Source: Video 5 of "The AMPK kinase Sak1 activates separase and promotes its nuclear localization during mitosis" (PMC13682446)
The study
The authors ask whether Sak1 regulates separase (Esp1), the protease that cleaves cohesin at anaphase, in Saccharomyces cerevisiae. SAK1-E50K is a point mutant from their genetic screen.

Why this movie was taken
To compare separase localization in two strains mixed in one chamber. Both express Esp1-eGFP (green, separase); only the control also carries Htb2-mCherry (red, nuclei), so cells without red are the other strain. The caption calls that strain pds1Δ SAK1-E50K (securin deleted), released from G1 (α-factor) arrest; the label in the frames says only SAK1-E50K, as in Videos 2 and 4, so its securin status, and possibly the arrest used, is unsure. Panels: EGFP, mCherry, merge. Airyscan2 imaging; printed clock 0 to 1 h 30 min. The caption says every 2 min, but 31 frames over 90 min suggests about 3 min. Scale bar 10 µm.

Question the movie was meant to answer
Where is separase in the cells over time, and does this differ between the two strains?

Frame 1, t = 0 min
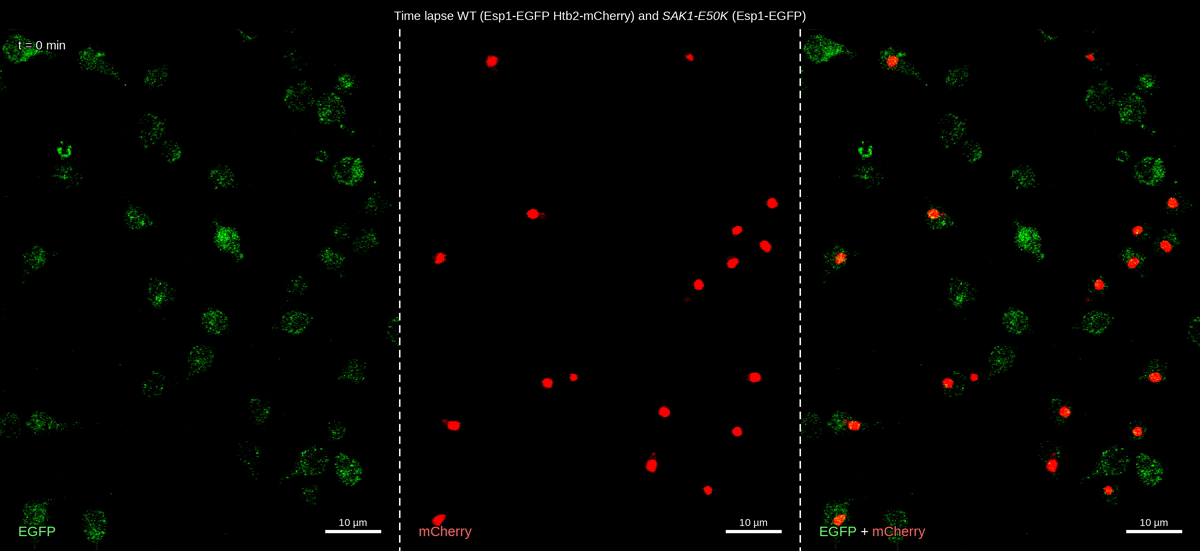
Separase (Esp1) is the protease that starts anaphase by cutting cohesin, the ring complex holding sister chromatids together. In budding yeast, securin (Pds1) both inhibits separase and helps bring it into the nucleus. Before anaphase, separase also gathers on spindle poles and spindle; APC/C-Cdc20 then destroys securin and frees it. Mixing the strains lets us ask, under identical conditions, whether Sak1-E50K changes where separase goes. If securin is also missing, as the caption says, any defect in nuclear entry could come from that alone.

Most cells now look to be before mitosis. Control cells mostly carry one compact Htb2-mCherry nucleus, with no chromatin stretched across a bud neck, and several cells of both strains taper to a point like mating projections. That fits α-factor arrest in G1, though small buds could look similar.

Esp1-eGFP is weak and speckled through the cell body in both strains. Some signal overlaps control nuclei, but no clear nuclear pool or spindle-pole dot stands out. This is expected in G1, when APC/C-Cdh1 keeps securin low. Several cells lacking Htb2 look larger and brighter for Esp1, but focal depth could contribute, and without a nuclear marker their nuclear separase can only be inferred from a local concentration of Esp1.

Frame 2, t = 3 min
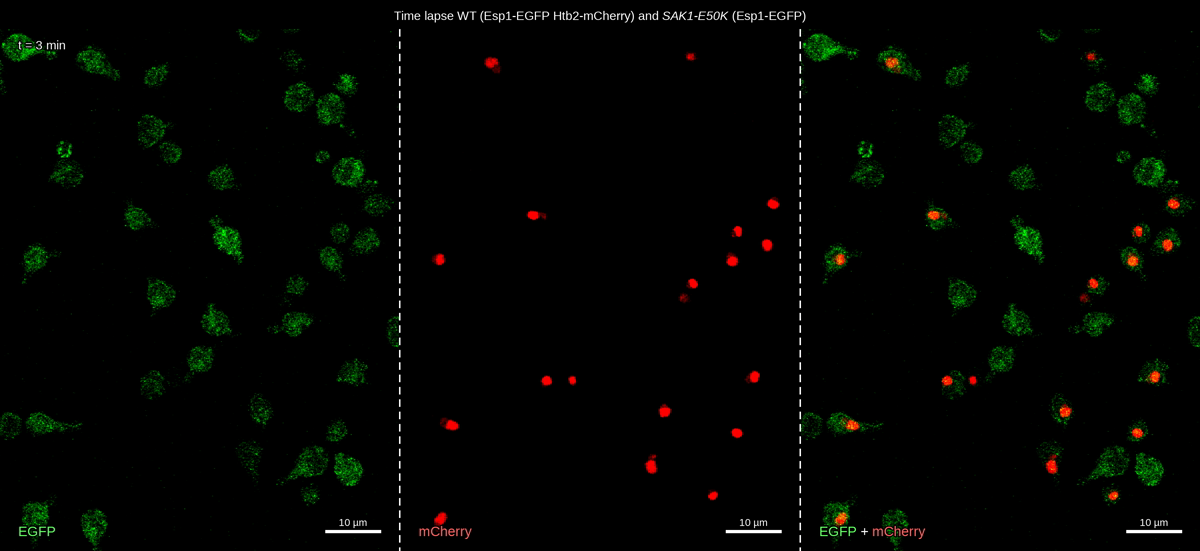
Separase has not visibly relocated in either strain: Esp1-eGFP still fills the cell body, with no spindle-pole dot or clear nuclear pool. The signal looks fuller and smoother in nearly every cell at once while Htb2 stays as bright as before. This points to a change in how the Esp1 signal was sampled, since new synthesis would hardly be so uniform in 3 minutes and a focus shift should also alter the nuclei.

The fuller signal does show cell shape better. Several cells have an extension, and some have two. The brightest Htb2-negative cell tapers to a point at one end and carries a small rounded knob at the other. The taper is probably a mating projection left by pheromone and the knob a young bud, since budding cells normally make one bud at a time and a released cell keeps its old projection. Small knobs on other cells of both strains fit the same reading. It supports α-factor arrest, but suggests that many cells have already passed Start and left G1.

Control nuclei remain mostly single and compact. A faint second Htb2 patch beside one nucleus is clearer, but a trace was there before, so it is probably out-of-focus chromatin and not division. In one large Htb2-negative cell, Esp1 is denser around a dim area, probably a vacuole excluding it.

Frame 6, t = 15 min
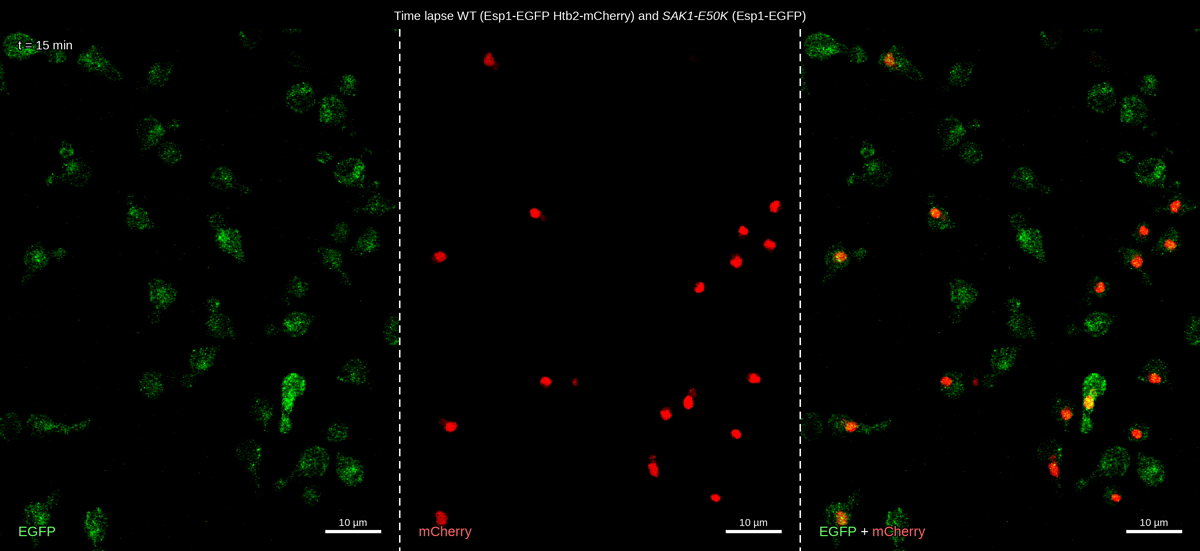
Separase begins to concentrate inside some cells of both strains, although most Esp1 is still spread through the cell body. In control cells Esp1 over the nucleus rises only modestly, from about 2 to nearly 3 times the surrounding level, and control chromatin stays unsegregated. Several Htb2-negative cells gain a denser patch in the mother body, probably the nucleus, although without a marker this is inferred. One control cell keeps a small bright Esp1 spot near its chromatin, a candidate spindle pole but too weak to be sure.

Growth is polarised: the small knobs on cells of both strains enlarge into rounded outgrowths while the tapered projections do not. These are therefore buds, so many cells have left G1 and are probably moving through S phase toward mitosis. This gives separase time to load before anaphase, consistent with securin being made again once APC/C-Cdh1 is off, which is not imaged.

The brightest Esp1 cell was not there 3 minutes earlier, so it drifted or settled in; it did not grow or switch on Esp1. It carries Htb2 at a constriction, with Esp1 filling its whole body and densest at the nucleus. High Esp1 signal is therefore not unique to the mutant. Some Htb2 nuclei fade, probably leaving focus, so a missing nucleus alone does not securely identify the other strain.

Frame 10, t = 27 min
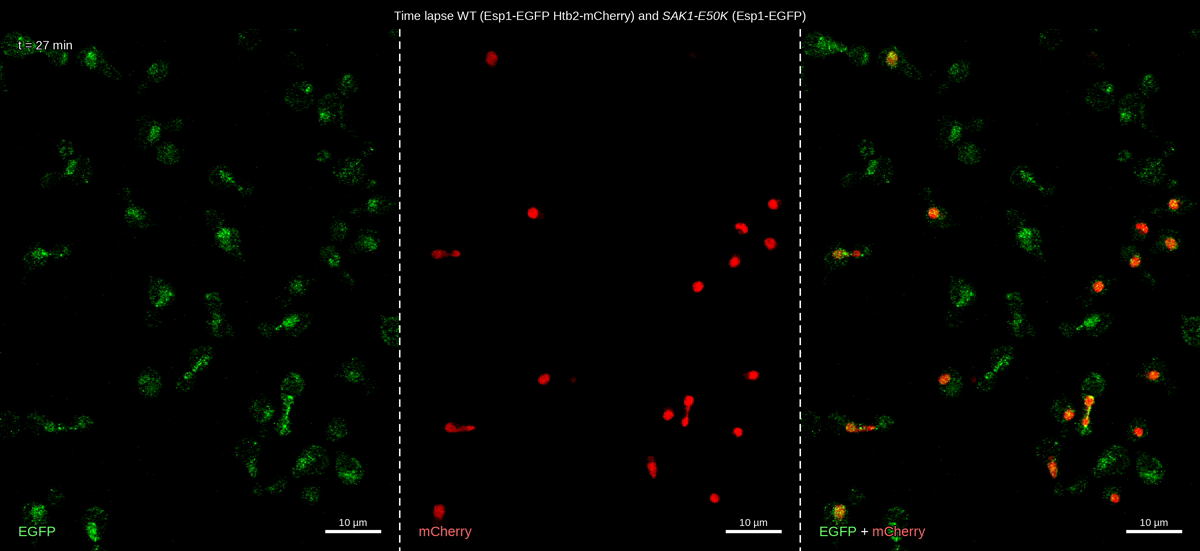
Separase loads into nuclei and the first cells of both strains then enter anaphase. By 24 min Esp1 over most control nuclei is nearly 5 times the surrounding level, up from nearly 3 at 15 min, and most Htb2-negative cells hold a dense patch, often close to the bud neck. This fits securin-assisted import before anaphase, and both strains load over much the same interval.

In control cells three Htb2 masses begin to stretch at about 21 to 24 min, and by 27 min two are dumbbells spanning mother and bud and the third a long streak, which fits cohesin having been cut. In the brightest control cell, Esp1 forms a rod between the two chromatin masses, probably along the elongating spindle.

Htb2-negative cells do much the same. In one, Esp1 first concentrates near the neck, then extends a thin process toward the bud; in two others it becomes a line through the neck. Mutant separase therefore probably reaches the nucleus and spindle too. If securin is truly absent, that placement does not strictly need it. Too few cells have divided to compare timing.

Other control nuclei remain compact while already carrying Esp1, so synchrony is loose and nuclear loading comes before segregation.

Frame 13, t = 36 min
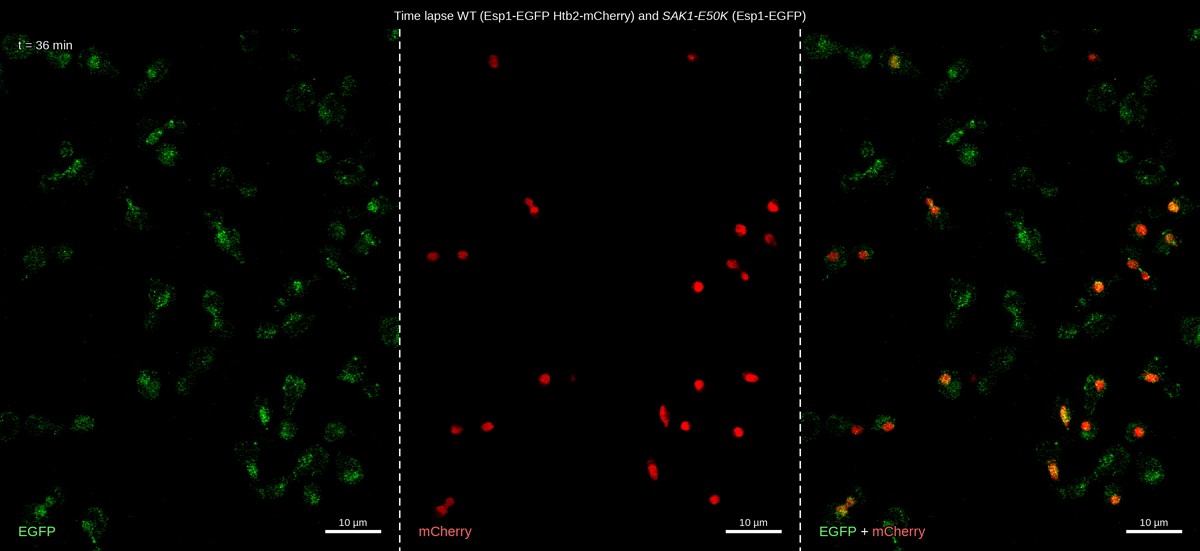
The first dividing cells finish anaphase, and separase leaves the structure that was probably their spindle. In the brightest control cell, the chromatin bridge thins at 30 min and gives way to two rounded masses by 33 min. Its Esp1 rod disappears over the same interval, leaving diffuse signal in both cell bodies. The separated nuclei also contain less Esp1 than several undivided ones. Spindle disassembly and loss of securin-assisted nuclear retention probably both contribute.

A second group of control cells follows: two nuclei begin stretching by about 30 min and another by 33 min, and all are dumbbells by 36 min. One carries Esp1 between its masses and in small spots near their ends, consistent with spindle and poles.

Htb2-negative cells show a similar cycle. One keeps an Esp1 line through its neck until 33 min but has diffuse signal in both bodies by 36 min, while others still hold lines. Separase placement and release thus look broadly alike, although small timing differences remain unresolved.

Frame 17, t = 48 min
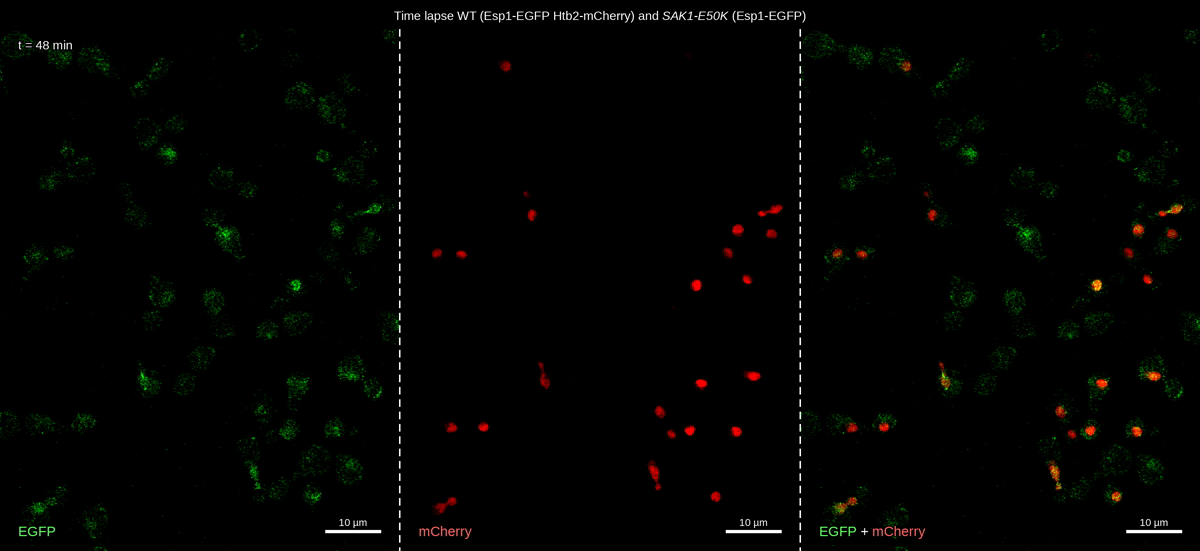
Separase runs through the same cycle in a further wave of control cells. Two compact, Esp1-containing nuclei begin stretching at about 42 and 45 min and are dumbbells by 48 min, each with an Esp1 rod along the bridge, probably the elongating spindle. Meanwhile, the control dumbbell with Esp1 between its masses keeps it at 39 min but has two rounded, Esp1-poor nuclei by 42 min. Another elongated nucleus threads into the bud, separates by about 45 min and also dims for Esp1. Loss of Esp1 thus repeatedly accompanies the end of anaphase.

Not all nuclei advance: one stays elongated near its neck throughout, extending only a small tip by 48 min, another sits two-lobed across its neck with dense Esp1, and a third remains round as its Esp1 becomes more concentrated, consistent with pre-anaphase nuclear accumulation.

Most Htb2-negative cells lose their lines and become diffuse, probably having exited mitosis. The brightest is later than its neighbours: its dense Esp1 stretches through the neck at 39 to 45 min and forms a second concentration in the bud, probably its nucleus dividing. By 48 min the bud concentration has gone and a patch remains in the mother. A few others still hold a patch. Loose synchrony still prevents a firm strain-timing comparison.

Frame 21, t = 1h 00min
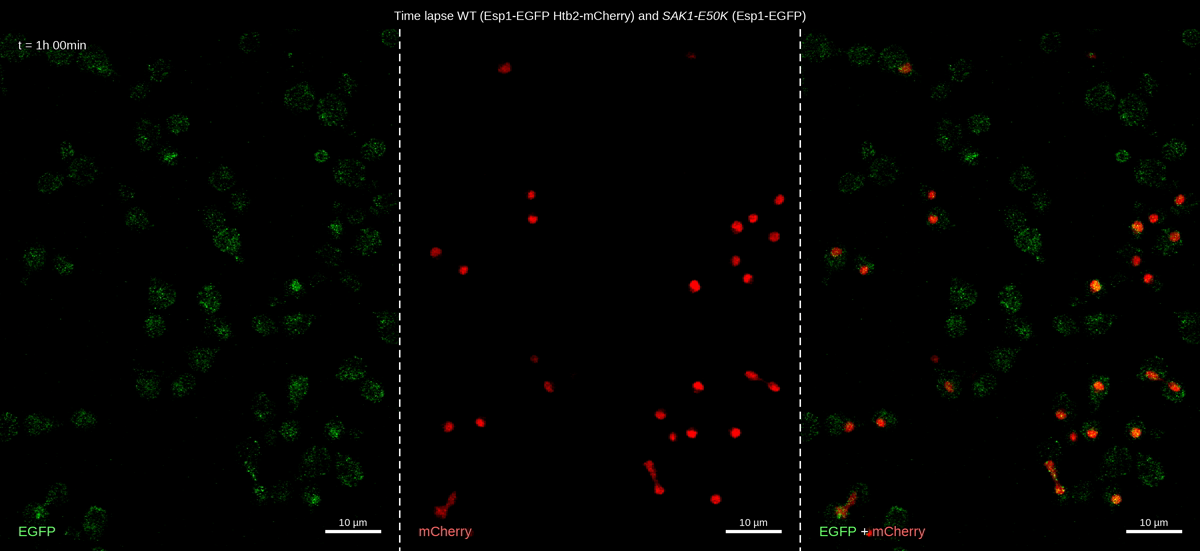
Separase completes its spindle cycle in more control cells. The two dumbbells that carried Esp1 rods at 48 min separate into two masses by about 51 to 54 min and lose their rods. A third nucleus puts out a tip at 51 min, is a dumbbell by 57 min and nearly divided by 60 min; Esp1 is dense on it early, then weakens. Segregation thus takes roughly 9 min. The nucleus stalled near its neck finally stretches at 57 min but keeps a bridge with speckled Esp1 at 60 min, so its delay was probably before full spindle elongation.

The two-lobed nucleus across its neck looks single at 51 min, then lengthens again with Esp1 still dense, suggesting movement through the neck or tilt, not division reversing. Several round nuclei retain Esp1, probably awaiting anaphase.

The brightest Htb2-negative cell, whose Esp1 had already spanned its neck, loses the remaining mother patch by about 54 min and is now diffuse in both bodies, as expected after mitotic exit. Another keeps a compact Esp1 patch, while most stay diffuse. Round control nuclei keep most of their Esp1 while divided ones lose it, so bleaching explains little of this loss; release from the nucleus, perhaps with some breakdown of Esp1, fits better.

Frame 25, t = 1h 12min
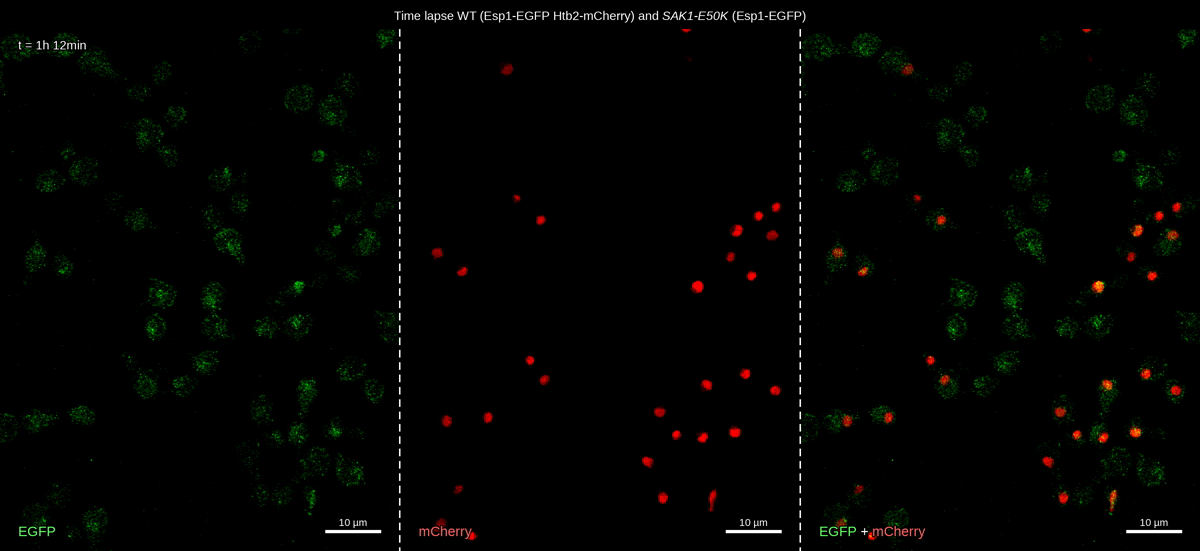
Separase leaves the dividing nuclei again as the remaining control dumbbells finish anaphase. The nucleus that stalled near its neck still has a thinning bridge at 63 min but forms two masses by 66 min, and the Esp1 speckles along the bridge go with it. It takes about 9 min from first stretching, as the others did, supporting a delay before spindle elongation rather than during it. A neighbouring dumbbell also separates by 66 min. A third, at the field edge, had sat two-lobed across its neck since about 33 min with dense Esp1. It draws apart at 60 to 63 min and by 66 min has two masses, joined briefly by a thin Esp1 thread, then dims. Lying across the neck is therefore not enough for segregation, and this nucleus was probably waiting before anaphase.

A late control nucleus that was round with Esp1 now enters anaphase: it lengthens at about 69 min and is a streak with an Esp1 rod along it by 72 min. Bleaching has therefore not hidden spindle separase. The brightest round nucleus keeps dense Esp1 without stretching, probably still awaiting APC/C-Cdc20.

Among Htb2-negative cells, one compact Esp1 patch disperses by about 66 min. Most remain diffuse with no new rod, so they probably exited mitosis earlier, but by about 72 min a few begin to show a small new concentration, perhaps early nuclear reloading.

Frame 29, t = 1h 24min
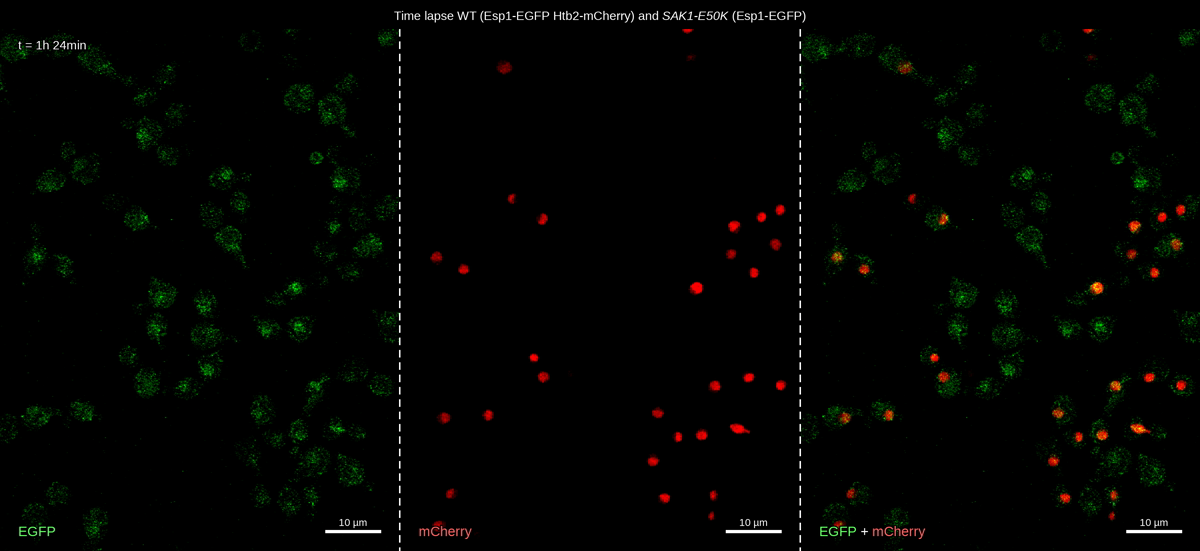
Separase goes through another round of anaphase in the control cells, while cells that divided earlier begin reloading it for the next cycle. The late control nucleus with an Esp1 rod is a dumbbell at about 75 to 81 min, with Esp1 along its narrowing bridge, and by 84 min has become two small masses with only a small Esp1 spot between them. It takes about 12 to 15 min, slightly longer than its predecessors, although its ends may lie partly out of focus. Another round, Esp1-rich nucleus waits until 81 min, then by 84 min pushes a tip of chromatin toward its bud, probably as APC/C-Cdc20 frees separase and the spindle elongates. The brightest round nucleus still keeps dense Esp1 without stretching.

Several Htb2-negative cells now hold Esp1 in a denser rounded patch, which strengthens from about 75 min onward with no clear rod yet. A few control nuclei that divided early also regain some Esp1 by 81 to 84 min. Esp1 across the whole field climbs again by about a third, while Htb2 rises only slightly. A recovery like this cannot be bleaching and is more than focus alone would give, so cells are probably making or stabilising separase as they load it into nuclei. If securin is absent from the mutant, such accumulation would not strictly require it.

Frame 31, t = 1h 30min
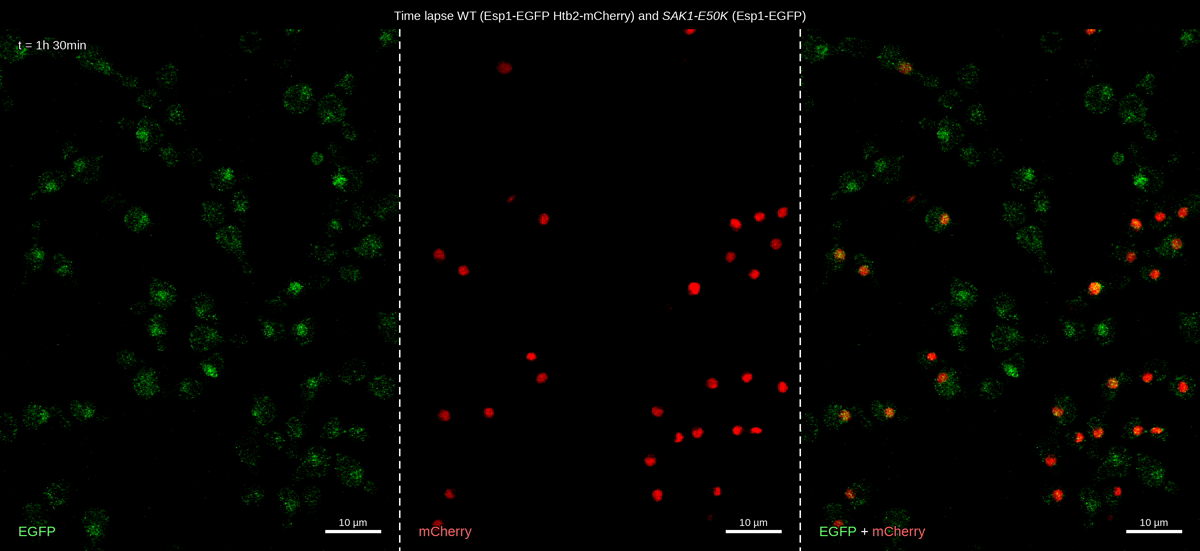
Separase carries one more control cell through anaphase, while cells of both strains that divided earlier load it again for what is probably their next mitosis. The control nucleus that had just pushed a tip toward its bud becomes an uneven dumbbell by 87 min and two masses by 90 min, with a small Esp1 spot between them, perhaps a spindle remnant. This fits the roughly 9 min segregation seen earlier. The brightest round nucleus still holds dense Esp1 without stretching, so nuclear separase alone does not trigger anaphase there; securin or another brake probably still restrains it.

Among Htb2-negative cells, one Esp1 patch becomes compact by 87 min and brighter and slightly elongated by 90 min. Several others also show denser patches, although no clear spindle rod forms. In controls, a few nuclei that divided in the first waves now hold Esp1 at 4 to 5 times the surrounding level, about double their level at 78 min. The mutant patches look stronger, but its cells are larger and entered mitosis in a tighter group, so this may reflect cycle stage more than Sak1.

Across the movie, separase localizes broadly alike in both strains. Loose synchrony, unmarked mutant nuclei and uncertain securin status leave differences in timing or amount unresolved.

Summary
Separase (Esp1) cuts cohesin so that sister chromatids can part; from other work, securin restrains it and aids its nuclear entry and spindle loading (PMC5880407) until APC/C-Cdc20 destroys securin. At 0 to 3 min Esp1-eGFP is diffuse in both strains and control nuclei are compact; buds then grow through 15 min, so many cells had already left G1. Esp1 loads into nuclei at about 15–24 min: over control nuclei it rises from about 2 to nearly 5 times the surrounding level, and most Htb2-negative cells form dense patches. Control chromatin first stretches at about 21–24 min. By 27 min Esp1 forms rods along what is probably the elongating spindle, between separating Htb2 masses in controls and as lines through the neck in some Htb2-negative cells. By 33–36 min the first control nuclei have separated and lost their rods. Further control cells repeat this loosely synchronised sequence until 84–90 min; segregation usually takes about 9 min. Nearly all Htb2-negative cells have lost their lines and patches by about 54 min. From about 72–75 min several regain dense patches, and a few early-dividing control nuclei follow by 81–90 min, probably reloading for another mitosis. Cohesin cleavage and securin loss are inferred, not imaged.

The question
Partly answered. In control cells separase is diffuse early, concentrates in nuclei before anaphase, lies along the probable spindle during segregation (27, 48 and 72 min), then becomes diffuse as the nuclei part. Htb2-negative cells show the same order: diffuse signal, patches from about 15–24 min, neck-spanning lines (27–45 min), diffuse signal, then later patches, so no gross mislocalization is evident. This is unlike the pds1Δ cells of Video 3 (there under Cdc20 arrest and release), whose nuclei hold less Esp1 than the surrounding cytoplasm. So either the Htb2-negative cells here have securin, as the frame label implies, or, if the caption is right, Sak1-E50K restores nuclear and spindle separase without it. The movie cannot say which. Nor can it settle nuclear amount or timing: mutant nuclei are unmarked, some control nuclei leave focus and synchrony is loose. Sak1's own effect cannot be isolated here.

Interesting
1. One control nucleus holds dense Esp1 from about 36–48 to 90 min without stretching, and a second, dimmer round nucleus also stays undivided. They could be held before anaphase, perhaps by the spindle checkpoint or imaging stress. The persistence is clear; the cause is a guess. Imaging securin and a spindle-pole marker, with and without Mad2, would test it.

2. Control cells keep entering anaphase until about 84–90 min, whereas Htb2-negative cells show no clear new rods after about 45 min and several regain strong Esp1 patches late. The mutant may divide earlier or more synchronously, but its cells also look larger, so they may simply pass Start sooner after release; rods may also be missed. Confidence is low. Marking nuclei in both strains, swapping markers, matching cell size and including single mutants would test it.

3. Nuclear Esp1 repeatedly falls, about four- to five-fold in the first dividers, as control nuclei finish separating, while undivided round nuclei keep theirs. Esp1 across the field also declines and then rises again from about 72 min, so bleaching is not the main cause. Separase may be exported, lose its nuclear anchor or be degraded once securin is gone, with spindle disassembly contributing. I am fairly confident of the pattern but not the mechanism. Quantifying nuclear and total Esp1 with stable securin, blocked export or a late-anaphase block (cdc15) could separate these.

